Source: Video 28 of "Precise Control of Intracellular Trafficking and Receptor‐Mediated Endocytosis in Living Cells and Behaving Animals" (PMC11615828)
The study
The authors build a tool, RIVET, in which a drug or blue light makes two protein tags bind each other. One tag is on chosen vesicles, the other on the cytoskeleton, so that vesicles can be tethered to their tracks.

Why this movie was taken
It is a swimming (thrashing) assay in young adult C. elegans. Left: wild type. Right: transgenic worm carrying heat-shock-driven mCh-CIBN-Rab3 (Rab3 targets synaptic vesicles) and EMTB-RFPnano-Cry2 (EMTB binds microtubules); blue light makes CIBN and Cry2 bind. Worms were heat-shocked at 33 °C for 1 h, placed in M9 buffer and kept dark for 15 min. The view is greyscale; no fluorescent marker is shown. Methods give 1 min before, 7 min during and 8 min after 488 nm light; the printed clock runs from 0.00 to 9.73 min in the usable frames, so the movie's exact light timing is unsure. Scale bar probably 1 mm, as in the matching figure.

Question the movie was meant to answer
Does blue light change how worms of each genotype swim, and if so, when and how?

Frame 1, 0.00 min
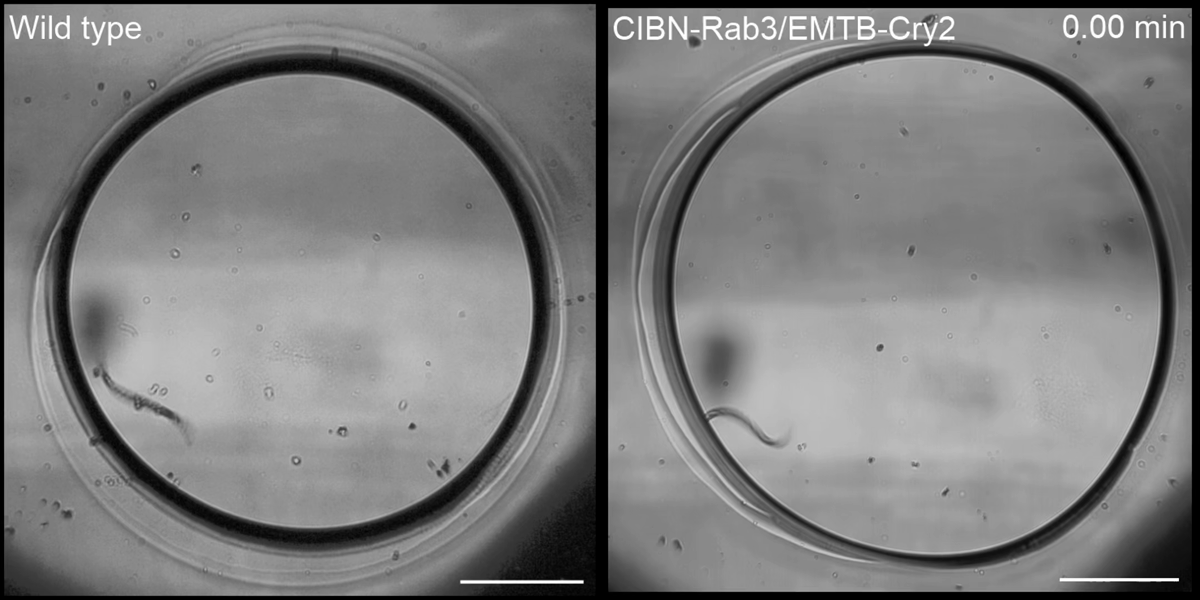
Each drop holds one young adult worm, and swimming reads out how well its motor synapses work. In *C. elegans*, cholinergic motor neurons excite the body-wall muscle on one side while GABAergic neurons relax the opposite side, and alternating this along the body produces thrashing. Each bend depends on synaptic vesicles, which carry Rab3, being available to fuse at presynaptic active zones. In the transgenic worm, blue light should bind CIBN-Rab3 to EMTB-Cry2 and so tether vesicles to microtubules. If that keeps enough of them from release sites, neuromuscular drive should weaken and thrashing should slow; dissociation of the pair in the dark could allow recovery. The wild type controls for light itself, since worms sense blue light through LITE-1 and can react to it behaviourally.

At the start both worms lie near the edge of their drops with curved bodies. The wild type holds a shallow S-bend and the transgenic worm a deeper arch with an opposite bend near one end, so both show body bends of opposite sign, as expected if muscle is being driven on both sides. One still cannot give beat rate, and this difference in posture may be only swim phase. No light label is shown, so by the protocol this should be the dark baseline, with vesicles largely untethered.

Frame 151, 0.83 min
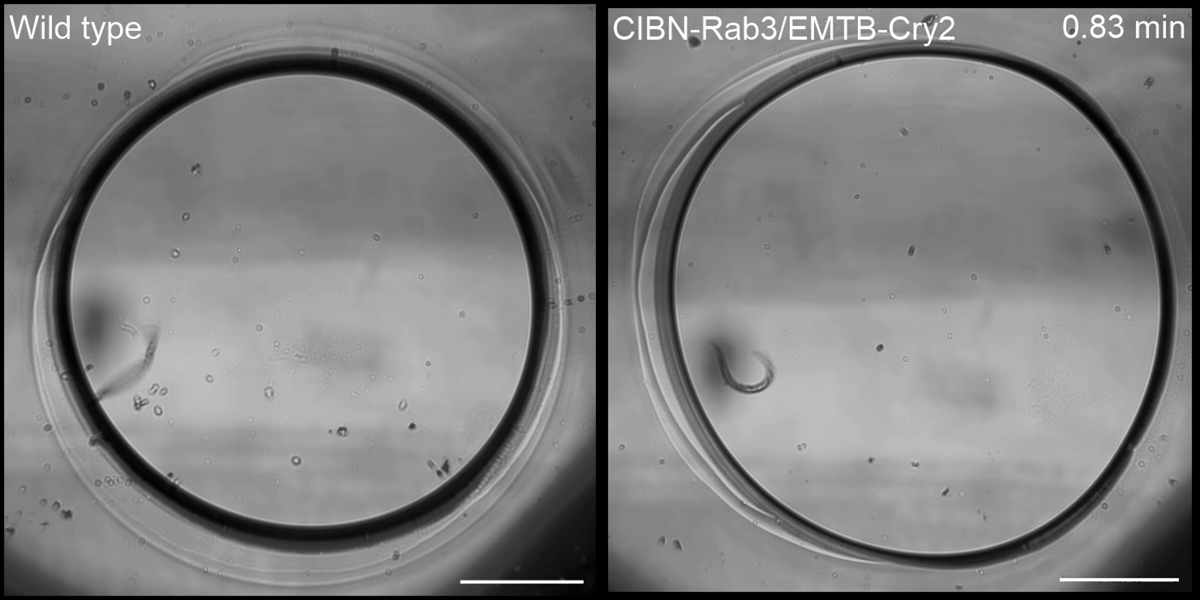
Both worms are swimming actively, so motor neurons in each genotype are still releasing enough transmitter to drive alternating bends. The wild type makes almost a full lap of its drop, keeping near the edge, while the transgenic worm loops through the interior and returns close to its start. Their bends change shape and side along the way, and the wild type's blurred ends at 0.83 min show fast sweeping within one exposure.

If this is still the dark minute, as the protocol suggests, heat-shock expression of the two fusion proteins has not by itself silenced neuromuscular transmission, probably because most vesicles remain free to reach release sites.

The transgenic worm closes into a tight loop at 0.19 min and opens again, so deep coiling is already part of its dark repertoire. The wild type also bends into a deep C at 0.18 min, so depth of bending does not cleanly separate the genotypes. Beat rate cannot be judged, because successive moments are too far apart to follow single strokes.

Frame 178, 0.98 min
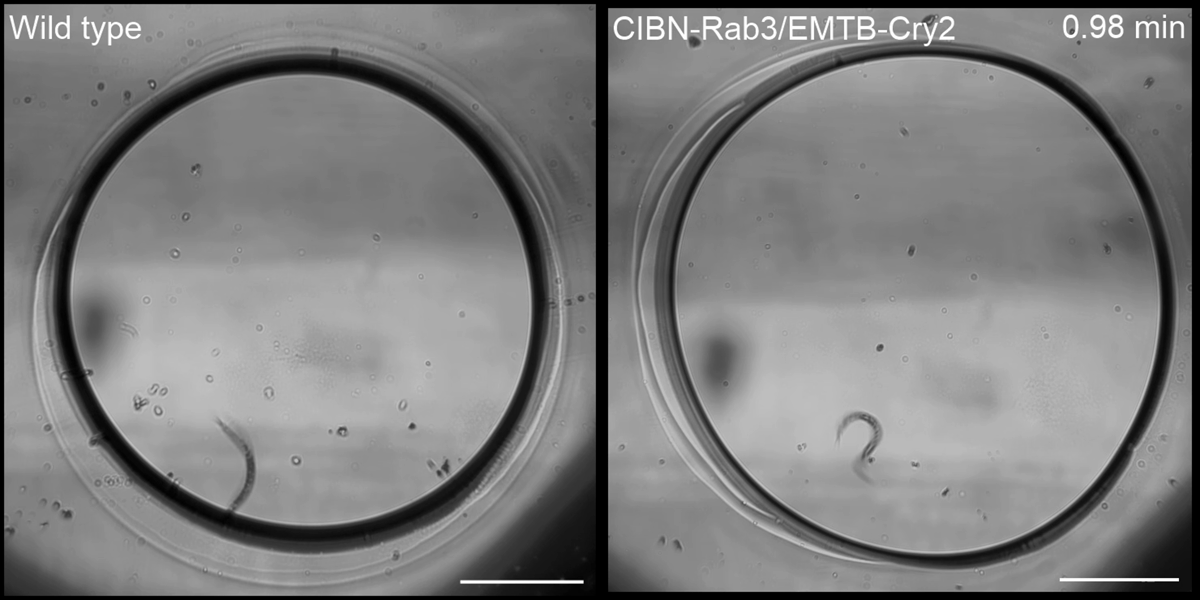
Motor circuits in both worms keep driving alternating bends, with no sign of weakened neuromuscular transmission over these roughly nine seconds. The wild type works along the drop's edge, one end often against it, and its main bend switches sides more than once. The transgenic worm turns away from the edge and swims inward, passing through C- and S-shapes to the hooked posture at 0.98 min. Each ends a little over one body length from its start.

The wild type curls deeply again at 0.89 and 0.96 min, so deep curls are ordinary swimming postures in both animals here. The transgenic worm shows opposite bends along its body more often, but the edge may constrain the wild type's shape.

This is probably the end of the dark baseline, with enough untethered vesicles at transgenic synapses to sustain release. No light response is evident, and beats between these moments could be missed.

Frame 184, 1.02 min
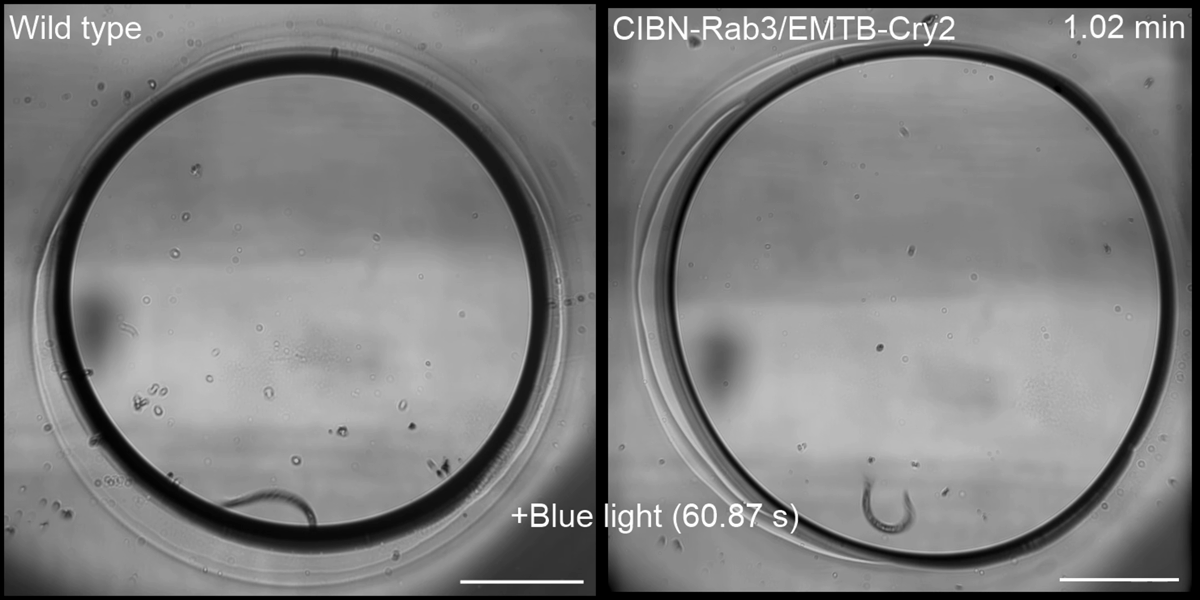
Blue light has just come on: the movie marks it at 60.87 s, which matches the 1.01 min clock, and the background shading of both drops shifts within a second of the same moment. The preceding minute was therefore the dark baseline.

The transgenic worm's motor neurons still drive alternating bends across the switch. It flips from a C to the opposite C before light, then goes through an S to a deep U within the first moments of light, while shifting toward the drop's edge. The wild type reverses its bend and straightens before light, then lies as an arch against the edge in both lit frames. That could be a brief pause, edge contact or the same swim phase sampled twice, so it is not yet a LITE-1 response.

In other cells, Cry2 and CIBN associate within seconds. Tethering has therefore probably only begun here, and already docked vesicles could sustain release for now.

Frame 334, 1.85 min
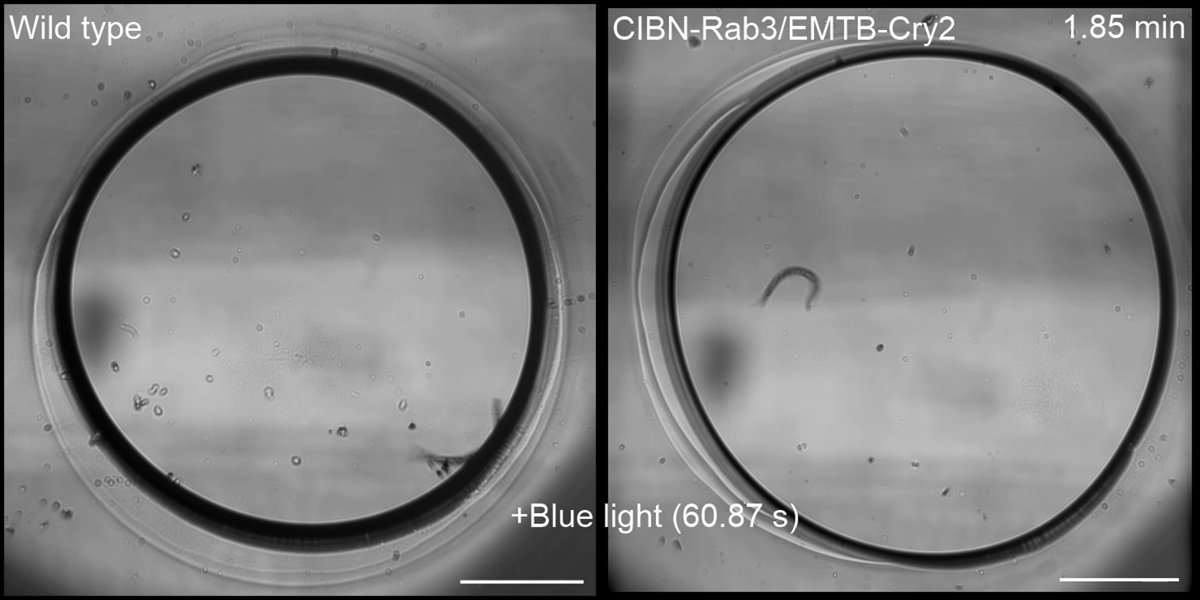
Motor circuits in both worms still drive swimming after about 50 s of blue light, so any vesicle tethering has not yet caused paralysis. The wild type travels a little more than one lap along the drop's edge, changing bend as it goes, with its ends blurred by sweeping at 1.85 min. Its arch at light onset was therefore not a lasting arrest. This lap is slightly longer than the one in the dark, which could be mild LITE-1-driven arousal or ordinary variation.

The transgenic worm first works back and forth near the edge, closing into a tight coil at 1.28 min and reopening at once, as it did in the dark. It then crosses about 2 mm into the upper interior between 1.44 and 1.58 min before turning back. Its posture changes from moment to moment are as large as in the dark minute, so its muscles still bend both ways.

This persistence is informative. In worms whose vesicles carry a self-clustering Cry2, light cuts swimming by about 80% within 20 s [PMC9763335]. Here tethering may be incomplete, may spare docked and recycling vesicles, or may not limit release at all. A modest fall in beat rate would be missed.

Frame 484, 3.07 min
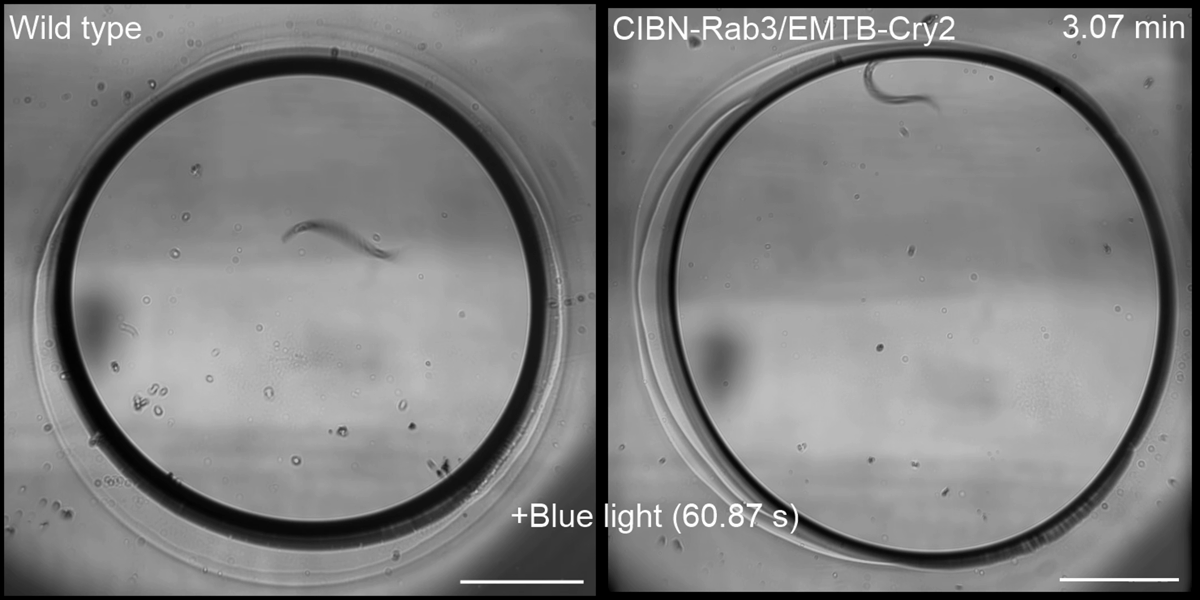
Blue light has now been on for about two minutes, and neither worm is paralysed: motor neurons in both still drive bends of changing shape. The transgenic worm stays mostly along one side of its drop until 2.77 min, passing through S-shapes, a closed loop at 2.25 min and a tight coil at one end at 2.54 min that has opened within about a second. It then moves about 2 mm to a new part of the edge, so neuromuscular drive still supports propulsion.

Coiling is known in other *C. elegans* strains with impaired cholinergic transmission, so tethered vesicles could in principle be unbalancing excitation and relaxation. But this worm coiled the same way in the dark, and the wild type curls deeply at 2.54 min and closes into a loop of its own at 2.75 min. Coiling here is therefore not evidence of tethering.

The wild type goes up the edge, doubles back, then enters the interior with its ends blurred by sweeping. Leaving the edge could be light avoidance through LITE-1 or ordinary steering. From 2.27 min, more time passes per frame, so playback speed cannot be read as thrashing rate.

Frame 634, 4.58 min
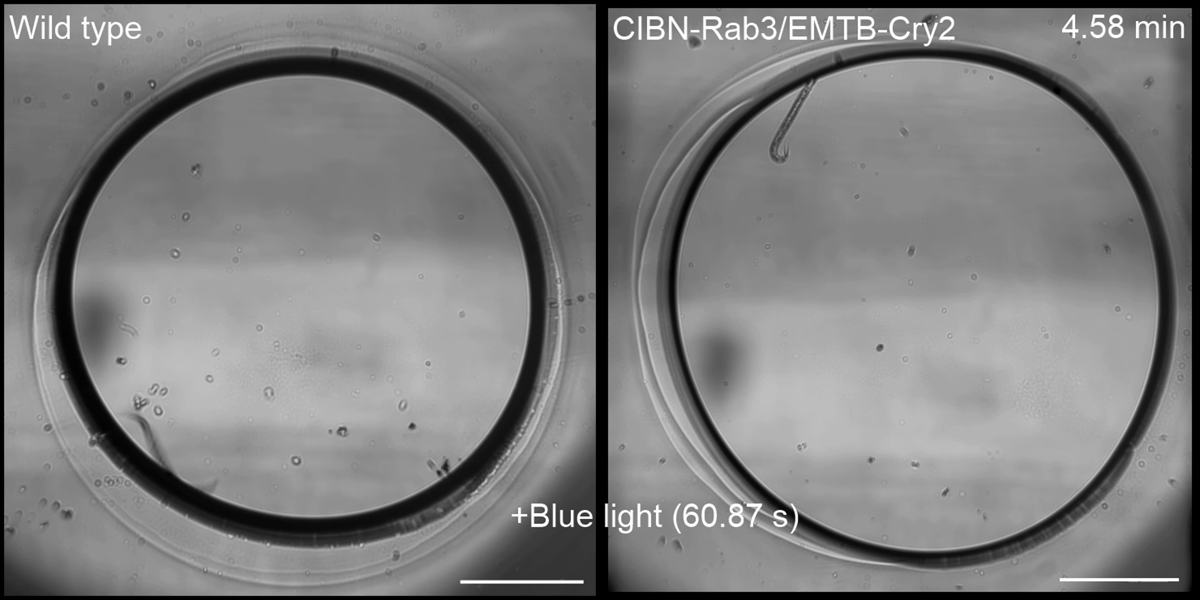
The transgenic worm stops swimming abruptly, about 3.4 min into blue light, while the wild type keeps thrashing. Until the stop its motor neurons still drive strong bends: it travels 2 to 3 mm between some earlier moments, and although it stays within about 1 mm from 4.09 min, its body sweeps in a broad blur at 4.33 min and is a curved C with blurred ends at 4.37 min. At 4.40 min the same animal is a sharply resolved straight shaft with one hooked end, and it has barely moved by 4.58 min, when only the hook has tightened. The hooked end tapers to a fine tip and is probably the tail.

The coils at 4.09 to 4.28 min open within a second or two and match coils made in the dark, so they do not mark failing transmission.

A gradual emptying of release sites should weaken bending before it ends, and no such run-down is visible, though sampling is too coarse to exclude a falling beat rate. The change looks more like a switch between states. Wild-type worms in liquid also cease and resume swimming suddenly, resting in a sharply bent posture [PMC7478975]. Tethering could have silenced a circuit that sustains swimming, or the animal may have entered quiescence. The wild type's persistence shows that light alone need not do this.

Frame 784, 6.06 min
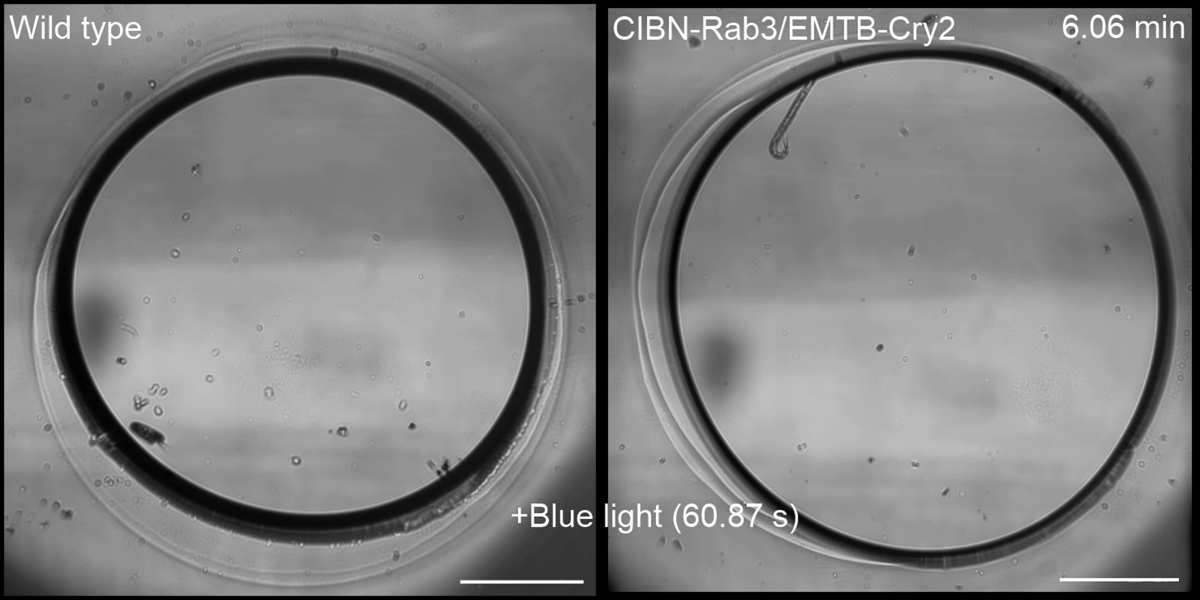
The transgenic worm stays almost motionless from about 3.5 to 5 min of blue light. Its body keeps the same position and nearly straight shape at every sampled moment, with the blunter end at the drop's edge. Only the finely tapered hooked end changes, closing to a small loop by about 5 min and then beginning to loosen, so a little muscle activity or slow relaxation remains. The edge may hold one end, but an animal with normal drive should still bend its free part.

The wild type keeps travelling along the edge under the same light, passing through arch, S and U shapes with blurred ends. Its short, dark outline at 6.06 min is probably the body folded or tilted out of plane.

Stillness this complete fits a strong block of transmission by tethered vesicles, but it equally fits behavioural quiescence: wild-type worms in liquid alternate swimming with quiet bouts lasting several minutes [PMC2834598]. Such bouts are uncommon early in a long swim, which makes a spontaneous one less likely without excluding it. The sudden onset favours a change of state over slow depletion of vesicles.

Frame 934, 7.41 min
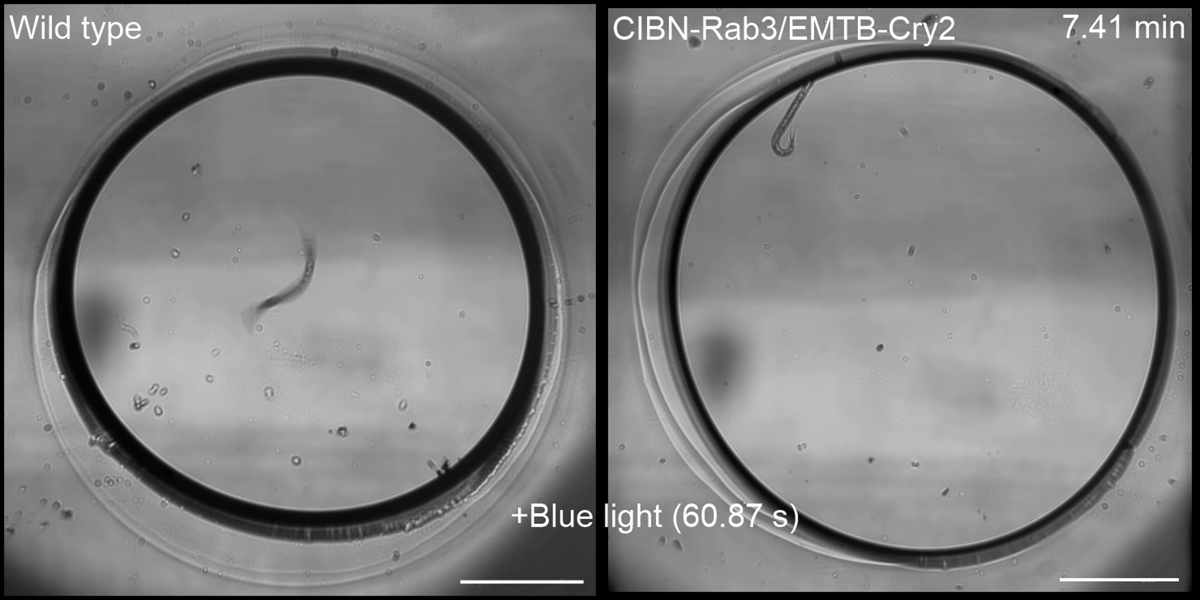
The transgenic worm's near-arrest holds through about 6.4 min of blue light. It stays in place with one end at the drop's edge and most of its body straight, making no swimming bend at any sampled moment. The hooked end slowly opens over the whole interval without any stroke, so it is not a tightening contracture and may simply be relaxing.

The wild type still has strong alternating drive. It crosses between the lower edge, the interior and the far side of the drop, reverses its curvature, and sweeps both ends into a blur at 7.41 min. This argues against phototoxicity or exhaustion common to both worms, though not against damage specific to the transgenic one.

Light should keep renewing Cry2–CIBN pairs, so Rab3 vesicles may stay tethered throughout. A sustained block of release and a long quiescent bout would look alike here, because the movie shows neither vesicles nor muscle currents. How quickly movement returns in the dark is the next test: it should follow the unbinding of the pair if tethering alone holds the worm still.

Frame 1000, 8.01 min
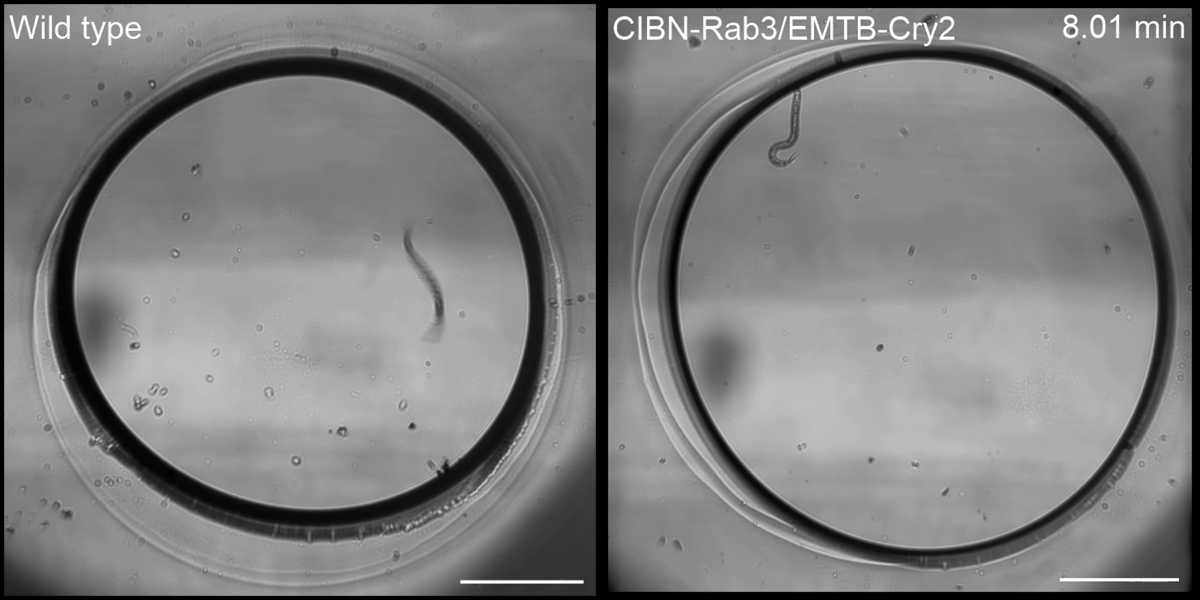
The transgenic worm's motor system is strongly suppressed but not fully silent as the light period ends. Its posture holds at 7.51 min, but between 7.54 and 7.56 min the straight part swings around the end at the drop's edge and two opposite bends appear along the body. It drifts to a straighter shaft with an open hook by about 7.70 min, then adjusts the hook slightly at 7.9 min. The light label is still on for both movements, so neither is dark recovery. At least some motor synapses can therefore still release enough transmitter to bend the body under light, which fits an incomplete block or a quiescent animal shifting posture.

The wild type travels along the lower edge and around to the opposite side, passing through S and U bends, so its neuromuscular drive persists through seven minutes of light.

The light label is gone by 8.01 min, about 7 min after onset, as the protocol states. Cry2 complexes typically take minutes to come apart in the dark, so tethering predicts a slow return.

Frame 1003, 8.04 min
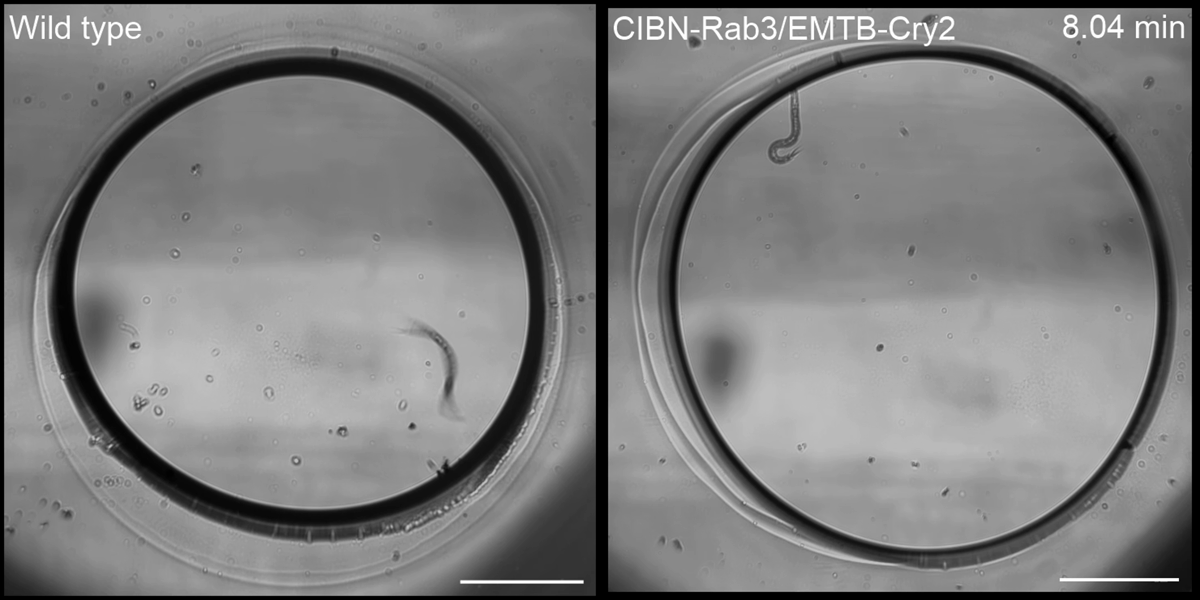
The transgenic worm is still held in its arrested posture over these roughly two seconds, as the light label disappears and the background shading of its drop returns to its dark-phase look. Its shaft, with one end at the drop's edge, and its open hook stay in place. Any shift of the shaft or of the hook's free tip is too small to call renewed movement. This is expected if Cry2–CIBN pairs are still bound: in other cells Cry2 complexes take minutes to come apart in the dark, and freed vesicles would then have to reach and refill release sites. The stillness does not yet separate reversible tethering from quiescence or lasting damage.

The wild type's motor neurons keep driving strong alternating bends. Its body goes from a shallow S to a C-shaped arch and advances roughly 0.6 mm, with both ends blurred by sweeping. The background of its drop does not change at this moment, unlike that of the transgenic worm, so its own light may still be on. These frames therefore say nothing about how a wild-type worm responds to light-off.

